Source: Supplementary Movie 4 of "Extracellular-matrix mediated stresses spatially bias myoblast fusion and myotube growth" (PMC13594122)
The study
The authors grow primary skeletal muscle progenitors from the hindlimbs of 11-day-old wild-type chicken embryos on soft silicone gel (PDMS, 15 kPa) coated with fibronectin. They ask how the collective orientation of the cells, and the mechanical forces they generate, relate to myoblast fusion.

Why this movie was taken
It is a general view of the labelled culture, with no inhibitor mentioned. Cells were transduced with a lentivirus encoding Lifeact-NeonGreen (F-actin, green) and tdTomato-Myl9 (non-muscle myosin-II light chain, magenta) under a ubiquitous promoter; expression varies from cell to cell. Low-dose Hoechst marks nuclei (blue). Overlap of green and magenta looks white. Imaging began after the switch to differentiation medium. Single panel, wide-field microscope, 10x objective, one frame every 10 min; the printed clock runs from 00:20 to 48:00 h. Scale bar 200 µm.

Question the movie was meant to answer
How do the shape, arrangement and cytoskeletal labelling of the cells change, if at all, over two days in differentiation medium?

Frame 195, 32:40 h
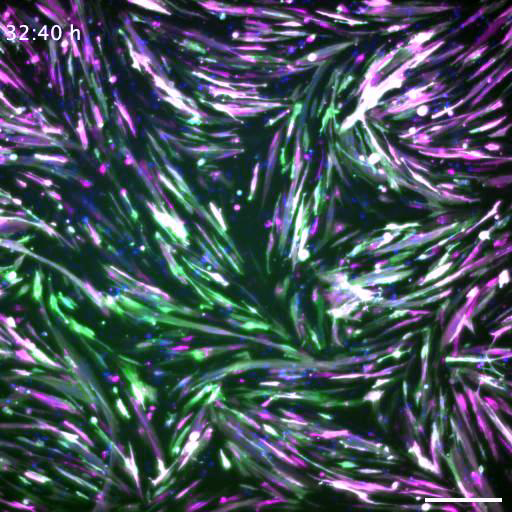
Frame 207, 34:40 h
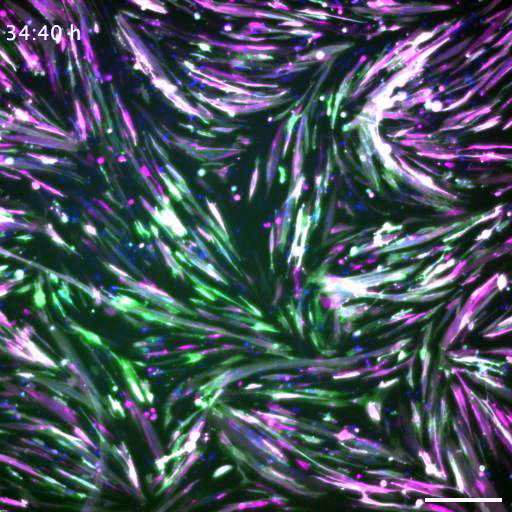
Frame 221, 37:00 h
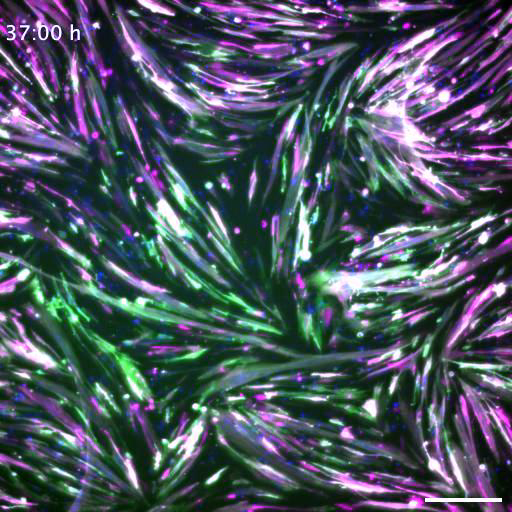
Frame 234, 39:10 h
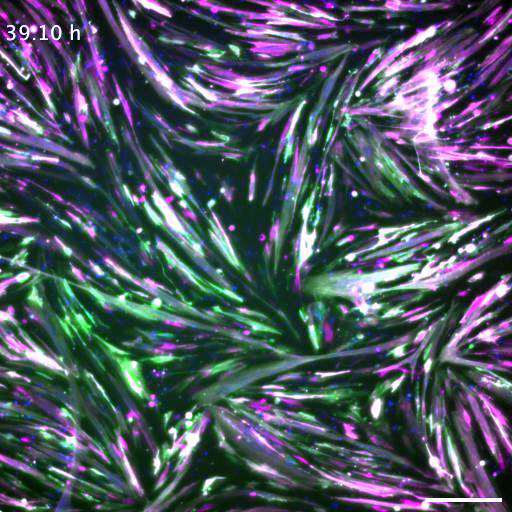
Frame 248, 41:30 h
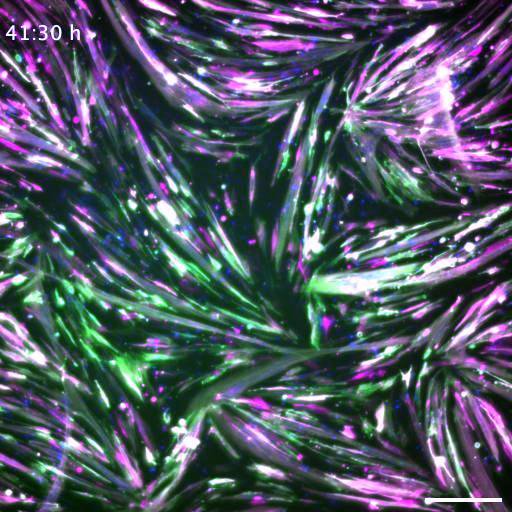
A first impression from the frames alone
The packed comet head leaves its bend and travels over or under its own tail. The cells at the bend pack in place until about 33:00. The Lifeact- and Myl9-rich bundle then advances toward the tail until 48:00, at roughly 20-35 µm per hour, lying across its own path. Tail strands continue across its line at a steep angle, so two cell groups overlap. Crossing layers at stationary comet defects are reported for C2C12 cells in PMC10019763, cited in the notes. Primary chick cells in differentiation medium on soft gel are a different setting. The delay of many hours suggests a threshold in density, matrix or adhesion, which is inference. Which layer is on top is not resolved.

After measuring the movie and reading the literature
A cell sheet slides across its own comet-tail
In one chick muscle culture, cells crowded at a comet-shaped bend sent out a thin sheet with a sharp curved edge, which crossed the comet's nearly still tail for about 15 hours while threads and haze still linked it to the bend.

What is missing comes first. There are no z data, no force map of this site and no perturbation, and my one test of whether tail cells persist under the moving front was inconclusive. Two layers are therefore inferred, from one clear site.

The motion itself is real. In the upper right, cells curve round a comet-shaped bend, a +1/2 orientation defect whose core stays within 28 pixels at six frames from 150 to 275. Cells pack at its head until about 33 h. A bright arc then moves toward the tail until the end, about 350 µm at a mean of 23 µm/h. Drift is negligible and there are no splices.

One correction matters. The packed bundle does not simply leave. After about 37 h it thins to a sharp line at the edge of a translucent sheet, with strands running back to a bright focus near the bend. The edge is concave toward the tail in the two frames where the fit held.

Overlap has support but not proof. Material at the edge moves at about 21 µm/h, while the median at 75-125 µm ahead is zero, so the tail is not pushed as one sheet. One tail strand runs across the edge line in frames 252-264. Against this, material up to 50 µm ahead does move, some strands appear to end at the front, and texture matches less well across the passage than elsewhere.

How general is it? Of five +1/2 bends inspected in this movie, one is clear, one weak, one ambiguous and two show no front. The weak one, at the bottom, rests on a single 2-h fit of 19 µm/h, after an edge that first moved partly the other way, and the map no longer marks a defect there at frame 275. Other movies give 0 clear repeats of 5 opened; Movie 2 has suggestive crossing arches, and Movie 6 was not inspected.

The source paper describes stable +1/2 defects, tailward flow and compression at heads; I found no second layer in the text searched, the captions or Supplementary Figs 4 and 5. Main figures were not supplied, and Supplementary Fig. 3 was read only as a caption.

The process is known: in C2C12 on glass, head cells at 14 of 15 stationary +1/2 defects migrate over the tail (PMC10019763). Left as new is one clear case in primary, differentiating chick cells on soft gel, somewhat faster, with a trailing sheet and no detected counter-flow. Pulling by tension is a guess. Contraction of one layer and rupture remain rivals. Z-stacks and laser cutting of the edge would decide.

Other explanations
1. One continuous layer contracting or being gathered (about 12%): predicts that tail cells ahead move with the front. Against: zero median displacement at 75-125 µm and one strand crossing. For: motion up to 50 µm ahead (partly the 55-µm window and round debris on the edge), the low texture match at the front, strands ending near it in frames 237-243.
2. Detachment or rupture of a stressed layer on soft gel (about 10%): a released arc would move toward its centre of curvature. For: concave edge; dark area beside the bottom site. Against at the main site: no bare hole. Can overlap with the tensed-arc version.
3. A fibroblast or matrix film unrelated to the defect (about 3%): it starts at the packed head and carries both labels; cell identity is untested.
4. Drift, splice or display scaling: excluded for the motion.
5. Ordinary motion of a +1/2 defect toward its tail, as the source describes: the core stayed within 28 px at six frames while the front moved about 134 px.

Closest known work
PMC10019763, Crisscross multilayering of cell sheets (opened in part). Same: contractile myoblast nematic; stationary +1/2 defects; head cells accumulate, then migrate collectively on top of the tail keeping their orientation, at 14 of 15 stationary defects. Differs: C2C12 on fibronectin-coated glass, unable to differentiate; fronts 12 ± 4 and 15 ± 7 µm/h, here about 23 at one site; there tail cells migrate the opposite way under the head, here no net counter-flow was detected. Left as new: one clear case in primary chick cells in differentiation medium on soft gel, with a thin trailing sheet and concave edge, which I did not find in the passages read.
PMC13594122 (source, opened): stable +1/2 defects and tailward flow; no layering found.
PMC13469578 (abstract only): hole formation in epithelial sheets on soft substrates; basis for rival 2.
PMC13274700 (abstract only): nematic fibroblast sheets contract after detachment.

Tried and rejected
Ridge tracking lost the edge in some rows after 39 h. Texture persistence across the passage: inconclusive and, taken at face value, lower at the front than elsewhere. Its field-wide random control was not recorded. Hoechst proxy (blue minus red): too saturated at the front to track nuclei. Speed alone is not special: 13% of windows field-wide exceed 15 µm/h. Bottom site: 19 µm/h is a single 2-h fit; the edge was noisy before (4.7 µm/h at 40-45 h) and at x 220-236 first moved away from the tail; the orientation map no longer marks a +1/2 core there at frame 275. Movie 1: too coarse to show a film.

